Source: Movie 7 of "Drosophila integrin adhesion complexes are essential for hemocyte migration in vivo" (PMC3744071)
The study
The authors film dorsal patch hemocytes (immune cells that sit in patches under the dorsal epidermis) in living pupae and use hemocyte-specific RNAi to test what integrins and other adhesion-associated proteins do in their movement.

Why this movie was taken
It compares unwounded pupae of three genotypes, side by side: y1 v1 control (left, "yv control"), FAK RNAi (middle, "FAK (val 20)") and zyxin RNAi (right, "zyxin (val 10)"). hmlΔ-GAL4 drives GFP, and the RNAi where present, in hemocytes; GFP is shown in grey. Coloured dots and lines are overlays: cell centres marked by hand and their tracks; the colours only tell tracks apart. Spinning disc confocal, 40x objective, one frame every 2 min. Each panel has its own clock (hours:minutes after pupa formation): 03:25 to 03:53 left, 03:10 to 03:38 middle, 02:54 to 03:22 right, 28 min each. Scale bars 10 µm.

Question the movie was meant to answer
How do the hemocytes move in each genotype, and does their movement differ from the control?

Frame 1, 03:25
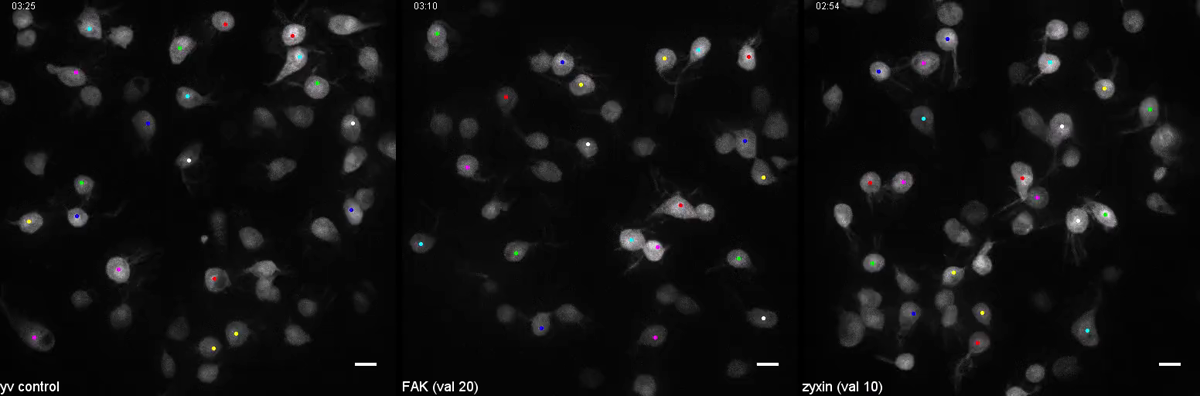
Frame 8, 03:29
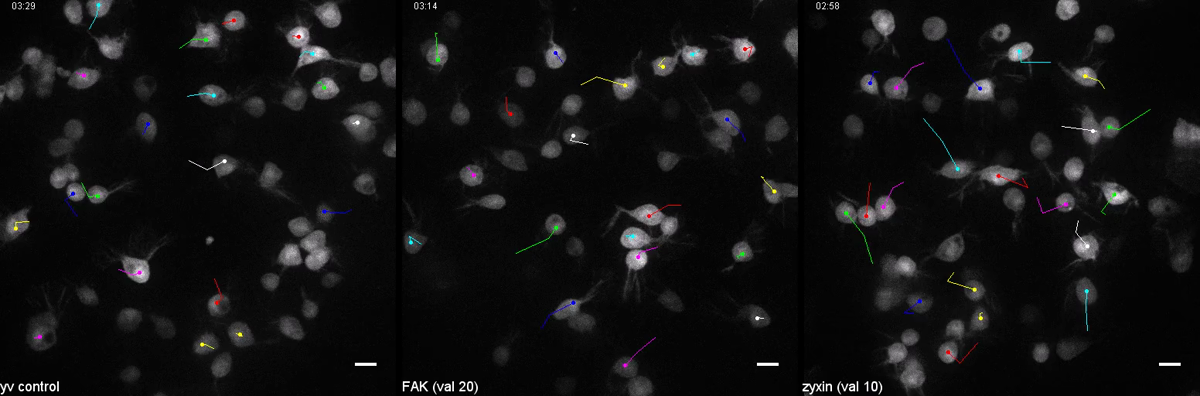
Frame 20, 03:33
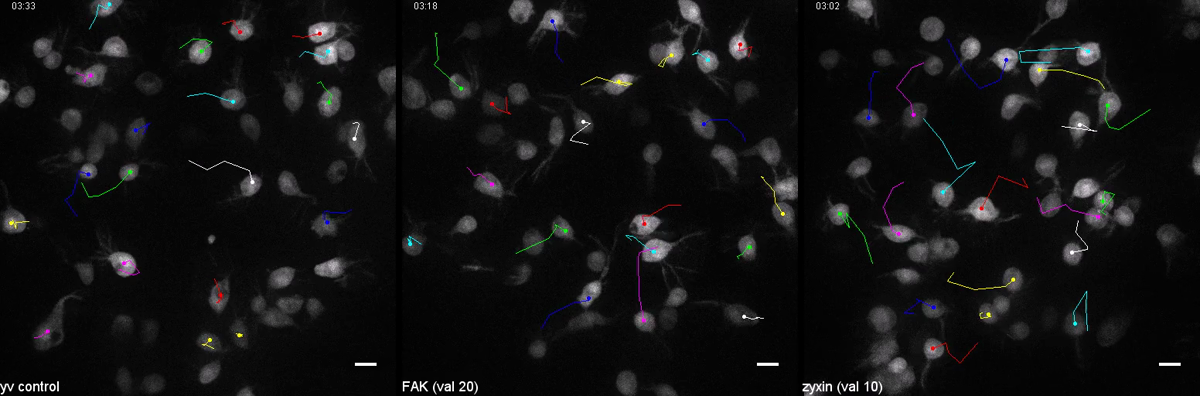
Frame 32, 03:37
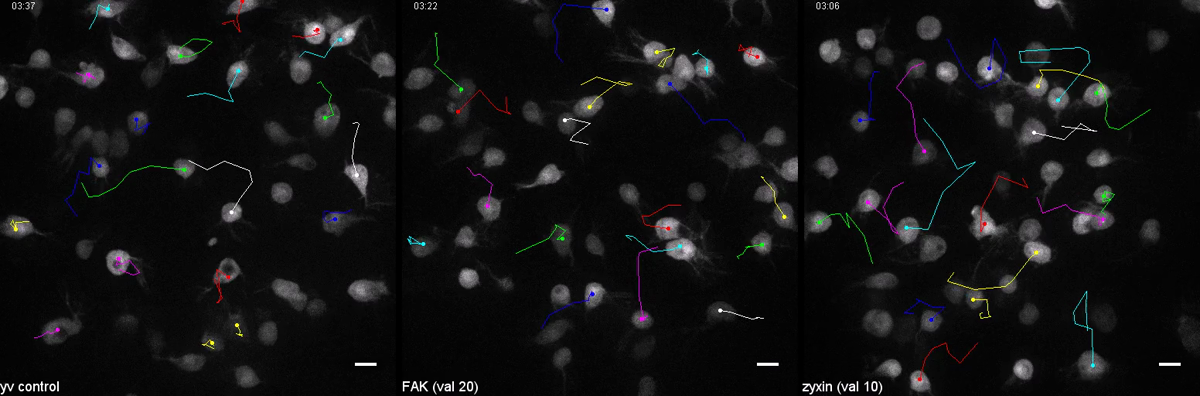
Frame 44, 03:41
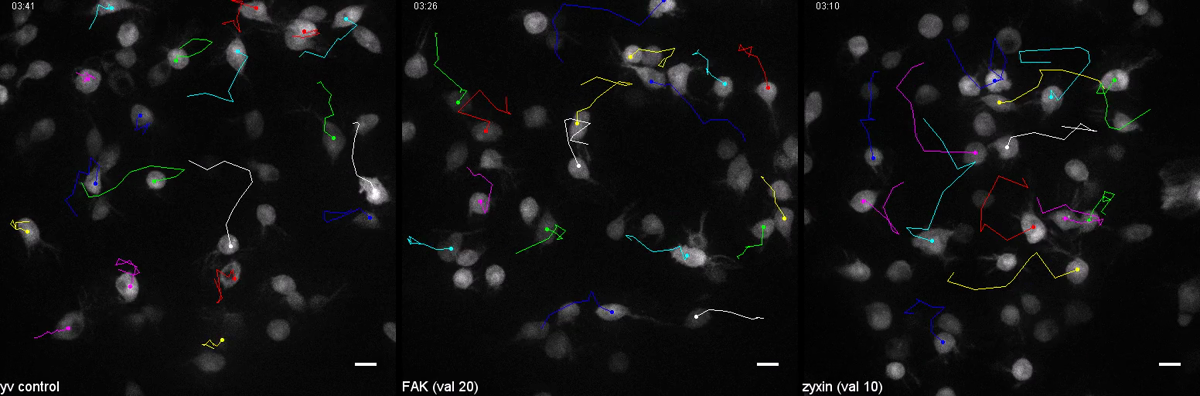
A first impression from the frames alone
Zyxin-depleted hemocytes crawl faster than the control shown, and the excess fades within 28 min. Notes and tracks: zyxin RNAi averages 3.8 µm/min against 2.3 in control. It slows from about 4.2 to 3.2 µm/min between halves, including among cells followed throughout, while control is steady. At matched clocks zyxin RNAi exceeds a younger companion control (about 4.1 against 3.1), and straightness hardly differs. Known from this study's companion movies: loss of integrin beta or talin slows hemocytes, so a speed-up is not the simple result of weaker adhesion. Inference: zyxin may reinforce loaded adhesions that act as a brake, and the brake may matter only in an early developmental window.

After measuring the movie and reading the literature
Zyxin-depleted fly blood cells crawl faster: already reported
In the one zyxin-depleted animal of this movie, fly blood cells crawl faster than in the control shown, which is the paper's own headline result; all 12 cells followed throughout also slow down over 28 minutes, but a second zyxin-depleted animal did not show this, so there is no evidence that it belongs to zyxin.

First, what is missing: the movies offered no age-matched replicate pupae, no second zyxin line and no mutant. The one repeat test available came out against the fading, and that test is rough.

Dorsal patch hemocytes disperse by crawling on integrin adhesions. The movie asks whether losing FAK or zyxin changes that. The first reader noted that zyxin-depleted cells are fast and that their advantage shrinks in 28 minutes.

Both are in the pixels of this one zyxin pupa. Linking the authors' own cell marks (15 time points, 20 cells per panel) gives 3.72 µm/min for zyxin RNAi, 2.34 for the control shown and 2.92 for FAK RNAi. The method repeats on one pupa from four files and finds the known slow integrin and talin knockdowns. Zyxin cells fall from 4.13 to 3.13 µm/min, and 12 of 12 cells followed throughout slow, against 7 of 13 in the control and 7 of 11 in FAK RNAi. Drift, crowding and loss of fast cells do not account for it. The excess shrinks but stays: 3.05 at the end against 2.33 in the control.

Several measurements limit the claim. Zyxin cells are not significantly faster than those of the yscv control pupa (p=0.10). Vinculin and one talin knockdown also slow, by a similar fraction. Image correlation changes in controls too. In the other zyxin pupa, filmed before wounding at 03:00-03:18, apparent movement rises, so the slowing is in 1 of 2 zyxin pupae.

The speed-up is the paper's headline: 3.75±0.36 against 2.77±0.60 µm/min, p=0.003, about 8 zyxin pupae, explained by blocked adhesion maturation. The zyxin pupa shown is average; the control shown is a slow one, so the movie overstates the gap. Age is probably not the main cause, since a younger control of another strain is slower at the same clock, 2.57 against 4.03, though that is one pupa.

The slowing is not in the paper, which plots one mean per pupa. The paper's raised speeds at 3-4 h APF and faster wound arrival later speak against a brake that matters only early. Variation between pupae or a passing change in activity is the best reading; its cause, and adhesion itself, were not tested.

Searches found no study of zyxin and pupal hemocyte speed over time. Zyxin knockdown slows mouse fibroblasts, so the sign depends on cell type or substrate. I score this low: correct, its main part already published, its new part not repeated.

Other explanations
Early-only zyxin brake: for, the decline here; against, excess still about 0.7 µm/min at the end, Movie 12 trend (weak), Fig 2B and 3B. About 8%.
Age confound for the speed gap (zyxin pupa 31 min younger than yv): against, yscv is younger still and slower at the same clock, 2.57 vs 4.03, but that is one pupa of another strain. About 10%.
Dropout or staying-in-view bias: the pooled yscv fall vanishes in followed cells; in zyxin it grows, and lost cells were slower (3.42 vs 4.55). A bias from choosing cells that stay in view was not simulated. About 7%.
Drift: small effect when subtracted. Under 5%.
Crowding: neighbours within 20 µm 2.38 early and late. Under 10%.
Bleaching: brightness falls about as much in yv (65 to 44) as in zyxin (70 to 53), and yv does not slow; phototoxic damage not excluded, about 10%.
Spliced or mistimed frames: clock even over 15 points; unlikely.
(These concern two different claims and do not sum to one.)

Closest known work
Nearest: PMC3744071 (the source, opened): same movie, same speed-up, same kind of explanation; what is left is only the slowing within this one recording.
PMC3863427 (opened, keyword passages): ecdysone activates hemocyte motility, patches disperse by 1-2 h APF; no zyxin, no decline in the passages read.
PMC8637444 (opened, keyword passages): zyxin-knockdown fibroblasts are slower than control (0.16-0.18 vs 0.26-0.40 µm/min); opposite sign.
PMC12393715 (opened, keyword passages): muscle fragments slow at 30-50 h APF; different object and stage.
PMC10452081 (search abstract only, not opened): zyxin silencing increases osteosarcoma cell migration.
Hoffman 2006 and Fraley 2010 are cited by the source for the speed-up; not found and not read.

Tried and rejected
Not done: age-matched replicate zyxin and control pupae (not available in the movies opened), a second zyxin line or mutant (none in the paper), a positive control and drift correction for the marker-free tracker in Movie 12, and a simulation of staying-in-view bias.
Rejected: four dot-linking attempts, which found too few dots, stuck on old track vertices or added spurious white dots, biasing late speeds down; one run gave no output. Final linking is; one yv white track was cut where it merged with a neighbour. Scale-bar detection in Movie 12 picked up a wrong object, so only pixel trends are used.
Drift, crowding, dropout, focus and bleaching were examined as causes of the slowing; none accounts for it.

